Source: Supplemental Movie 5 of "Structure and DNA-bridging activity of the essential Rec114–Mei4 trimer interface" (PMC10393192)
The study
Rec114 and Mei4 are budding yeast proteins needed to make the DNA breaks that start meiotic recombination. The authors study the structure and DNA binding of a purified minimal complex, RM-TDB (Rec114 C terminus plus Mei4 N terminus).

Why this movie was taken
It is a cell-free, single-molecule experiment combining an optical trap with scanning confocal imaging. A trapped streptavidin-coated bead (4.89 µm) carries biotinylated phage λ-DNA attached to that one bead only ("dangling") and stretched out by buffer flow. It is in a channel with 20 nM RM-TDB, a mix of unlabelled protein and protein labelled with the dye LD650. The imaging buffer normally also contains the DNA dye SYTOX Orange. One panel, shown in yellow; the text available does not say which dye the yellow is, though protein (LD650) seems likely. Printed clock 00:00 to 01:24, read as min:s; 15 frames, about 6 s apart. Scale bar 2 µm.

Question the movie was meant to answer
Does RM-TDB signal appear on dangling DNA, where, and do its brightness or position change over time?

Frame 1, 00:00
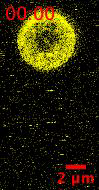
Rec114 and Mei4 help yeast cells make the DNA breaks that start meiotic recombination. In other work the full-length proteins form a complex of two Rec114 and one Mei4 that gathers with DNA into condensates, thought to concentrate the Spo11 break-making machinery. Here only the minimal DNA-binding part, RM-TDB, meets a single λ-DNA (48.5 kb, about 16 µm when fully extended). The DNA is held by one end, so flow drag pulls hardest near the bead and hardly at all at the free end. Slack segments can therefore meet, and a protein that bridges them could fold the DNA up, which a tightly stretched molecule would resist. The experiment asks whether RM-TDB coats the DNA, collects in foci or compacts it.

At the start, no stable protein assembly is evident on the DNA. The bead has a bright shell, probably from labelled RM-TDB stuck to its surface, though bead autofluorescence or surface-bound DNA could contribute. Downstream there are only sparse one-line flashes, as expected from molecules crossing the scanning beam briefly. A few lie roughly below the bead and might be protein on a fluctuating tether, but they do not trace a continuous DNA, so its path and extension remain unknown.

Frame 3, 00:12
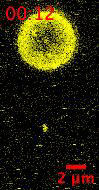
RM-TDB has begun to gather at one place on what is probably the dangling DNA, rather than coating it evenly. A faint focus appears at about 00:06, roughly 6 µm downstream of the bead edge, and by 00:12 it is brighter and more compact at nearly the same position. Protein drifting freely would be swept away by the flow and leave only one-line flashes. This signal spans several scan lines and persists between scans, so it is probably many labelled complexes held by the tether.

A single focus with no visible signal between it and the bead suggests cooperative assembly: the first bound complexes bring slack DNA segments together, creating more binding sites. The focus lies well short of λ-DNA's full 16 µm, which could mean the DNA is folded up, but weak extension or an internal binding site would fit too. The bead shell also brightens, consistent with more labelled protein arriving at its surface.

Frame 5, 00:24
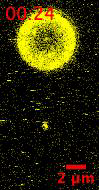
The RM-TDB assembly persists as a single focus, still held against the flow, so protein has been retained there for at least 18 s. It is still collecting protein at first: its total signal rises by about a third from 00:12 to 00:18. It then levels off by 00:24, when the focus is a little less concentrated but carries about the same total, as expected if the tether moves slightly during the scan. The bead shell keeps brightening, which suggests labelled protein is still arriving. A pause of one scan is too short to say that local DNA is running out or that loss and bleaching balance binding.

The focus moves about 0.1 µm nearer the bead in each of the two scans, about 0.25 µm in all. Progressive folding would reel it in this way, but so small a shift could equally be tether fluctuation, so compaction is not yet shown. At 00:24, several brief flashes cluster between bead and focus. They may be RM-TDB on the intervening DNA or passing molecules; none forms a second stable focus, so assembly remains confined to one site.

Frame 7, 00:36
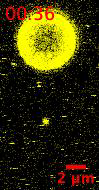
The RM-TDB assembly now appears to be drawing in DNA as it gathers protein. The focus moves toward the bead in two similar steps, about 0.4 µm in 12 s, and carries roughly 15% more signal at 00:30 and 00:36 than at 00:24. The small shift noted earlier now looks like the start of this trend, and the levelling of the signal at 00:24 was brief. Simple fluctuation should move the tether both ways, so directed retraction favours folding. Bridging by RM-TDB could reel in the segment between bead and focus; alternatively, collapse of the downstream DNA would reduce its drag, letting that segment recoil. Weaker flow would also shorten the tether, and the DNA itself is not visible, so compaction is likely but unproven.

A faint patch about 1 µm from the bead at 00:30 and a small two-part signal slightly farther out at 00:36 may be RM-TDB starting to bind tether DNA there. Their changing shape and position do not yet establish a second assembly. The bead shell continues to brighten.

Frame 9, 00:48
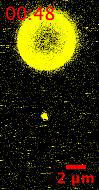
The RM-TDB assembly keeps retracting while it accumulates protein, as expected if bridging is steadily folding the DNA. It moves another 0.5 µm or so toward the bead, to about 4.6 µm from its edge, in two successive steps in the same direction, the first perhaps larger. That is close to the previous pace, about 0.04 µm per second. Its signal changes little at 00:42, then becomes clearly stronger and more solid at 00:48, so protein gain and retraction need not rise together in every scan.

A 0.5 µm shortening would take up at least 1.5 kb of DNA if the segment nearer the bead is being reeled in. Recoil of that segment, as collapsing downstream DNA loses drag, or weakening flow could produce the same movement.

The possible binding nearer the bead has not persisted, so those signals were probably passing or short-lived molecules. RM-TDB still has only one stable assembly, which suggests that growth there outcompetes new nucleation.

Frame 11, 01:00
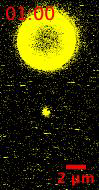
The RM-TDB assembly keeps moving toward the bead at nearly the same pace, as if it is still folding DNA, and it keeps gaining protein. It retracts about 0.2 µm by 00:54 and as much again by 01:00, ending about 4.1 µm from the bead edge. Every scan since 00:24 shows the same direction, about 1.3 µm in all, which makes random tether fluctuation very unlikely. If DNA on the bead side is being reeled in, that is nearly 4 kb; recoil or weakening flow remains possible.

The pace has not risen although the assembly is brighter than at 00:24, so retraction is probably not set simply by how much protein has gathered.

The focus becomes ragged and elongated along the flow at 00:54, then rounder and broader at 01:00. Its total signal is about a quarter to a third higher at 01:00 than at 00:48, and its saturated centre is also slightly larger, so the broadening probably reflects newly gathered protein. Jiggling between scan lines, perhaps because collapsing downstream DNA leaves less drag to hold the tether taut, could add to the ragged outline at 00:54. No second assembly forms.

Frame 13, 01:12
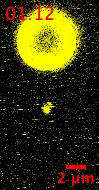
The RM-TDB assembly is still retracting toward the bead, so folding has probably not finished, though it may be slowing. Its main body moves a little under 0.2 µm by 01:06 and about the same again by 01:12, ending near 3.8 µm from the bead edge. That is about 0.03 µm per second, slightly below the earlier pace, but the irregular shape at 01:12 makes the difference uncertain. If DNA on the bead side is being reeled in, the total since 00:24 is now about 5 kb.

Protein content shows no clear gain at 01:06. At 01:12 the signal becomes larger and two-lobed, with an extension toward the bead and to one side. Newly incorporated protein or DNA could form this lobe, but the lines are offset sideways from one another, so a single assembly swinging on a slack tether during the scan would look similar. One scan cannot separate these, and no distinct second focus has formed.

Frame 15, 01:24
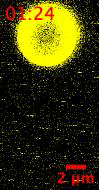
The RM-TDB assembly takes one more step toward the bead, then abruptly leaves the imaged region. At 01:18 it is one compact focus about 3.6 µm from the bead edge, some 0.15 µm closer than at 01:12. That step is about as large as the one before it, so folding has slowed from its fastest pace but not visibly stopped. The signal is at least as strong as at 01:00, so protein has not been lost beforehand. The return to a single compact shape favours a swinging assembly over a new lobe as the source of the earlier two-lobed signal.

By 01:24 the focus is gone, with no remnant along the tether path, while the bead sits about 0.4 µm farther upstream. Weaker flow would let the bead relax back in its trap and the DNA recoil or drift out of focus, and moving the trap could also displace the tether. DNA breakage or detachment would remove the assembly too, but losing the tether's small drag should barely move so large a bead. Dissolution or bleaching of many complexes within one scan is less likely, and the bead shell and passing flashes show imaging continued. The loss therefore does not demonstrate disassembly, and compaction remains likely but unproven.

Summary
RM-TDB appears to assemble at one place on a flow-stretched λ-DNA, then probably folds that DNA up. DNA held at one end is under little tension far from the bead, so slack segments can meet and a multivalent DNA-binding complex could bridge them. In work on a bacterial SMC protein, bridging proteins compact flow-stretched DNA preferentially from the free end for this reason (PMC4725763), so the focus may sit at or near the free end. At 00:00 there is no stable assembly. A faint focus appears at about 00:06, strengthens by 00:12 and holds against the flow. From 00:12 to 01:18 it moves toward the bead in every scan, from about 5.6 to 3.6 µm from the bead edge, while its signal more than doubles. Retraction slows a little after about 01:06 but has not visibly stopped. Folding of bead-side DNA, recoil after collapse of downstream DNA, or weakening flow could each explain it. At 01:24 the focus is absent and the bead has shifted about 0.4 µm upstream, so a change in flow or trap position, or loss of the tether, is likelier than disassembly. The DNA itself is never visible. Lengths rely on the scale bar, by which the glowing bead spans about 6 µm against its nominal 4.89 µm, so they may be somewhat too large.

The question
The movie answers this partly. Signal, probably RM-TDB, appears as one discrete focus downstream of the bead, with no lasting coating elsewhere (00:06 to 01:18). Its brightness rises unevenly, with brief pauses or dips at 00:24, 00:42 and 01:06. Total signal is at least 2.5 times higher at 01:18 than at 00:12, a lower limit because the centre saturates. Its position changes clearly, moving about 2 µm toward the bead between 00:12 and 01:18. What remains unproven is that the focus sits on DNA, that retraction means compaction, and why the focus is lost at 01:24. In another movie of the same study (Supplemental Movie 2), where DNA is visible, a hanging DNA thread gains protein at its tip and shortens within about 20 s, which makes the folding reading more plausible. A single molecule without a protein-free control cannot settle these points here.

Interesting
1. One assembly forms and no second one lasts. Growth may outcompete nucleation, or one site, such as the slack free end, may be favoured. Its gradual brightening argues against a large ready-made aggregate landing, unlike the big protein body that appears within one scan beside a held DNA in Supplemental Movie 4. Sure of the pattern, unsure of the cause. Map focus positions on many dye-stained DNAs, dangling and held at both ends at low tension.

2. Retraction runs at about 0.02 to 0.04 µm per second, fastest around 00:42 and slower at the end, although the assembly keeps brightening. Folding may be limited by how fast slack DNA is captured against drag rather than by protein content. Fairly sure of the pace, speculative on mechanism. Image the DNA dye alongside, vary flow speed, and measure force on doubly held DNA; if RM-TDB binding drives the folding, DNA-binding mutants should stop retraction.

3. The bead keeps brightening. Its shell is largely saturated by about 00:36, but the dimmer bead centre and the surrounding glow go on rising to the end, so protein probably continues to arrive. RM-TDB may stick to the bead surface or gather on other bead-bound DNA; in Supplemental Movie 2 beads carry several hanging DNAs. Confident of the brightening, unsure of the cause. Compare beads without DNA, blocked beads, and dye-only controls.

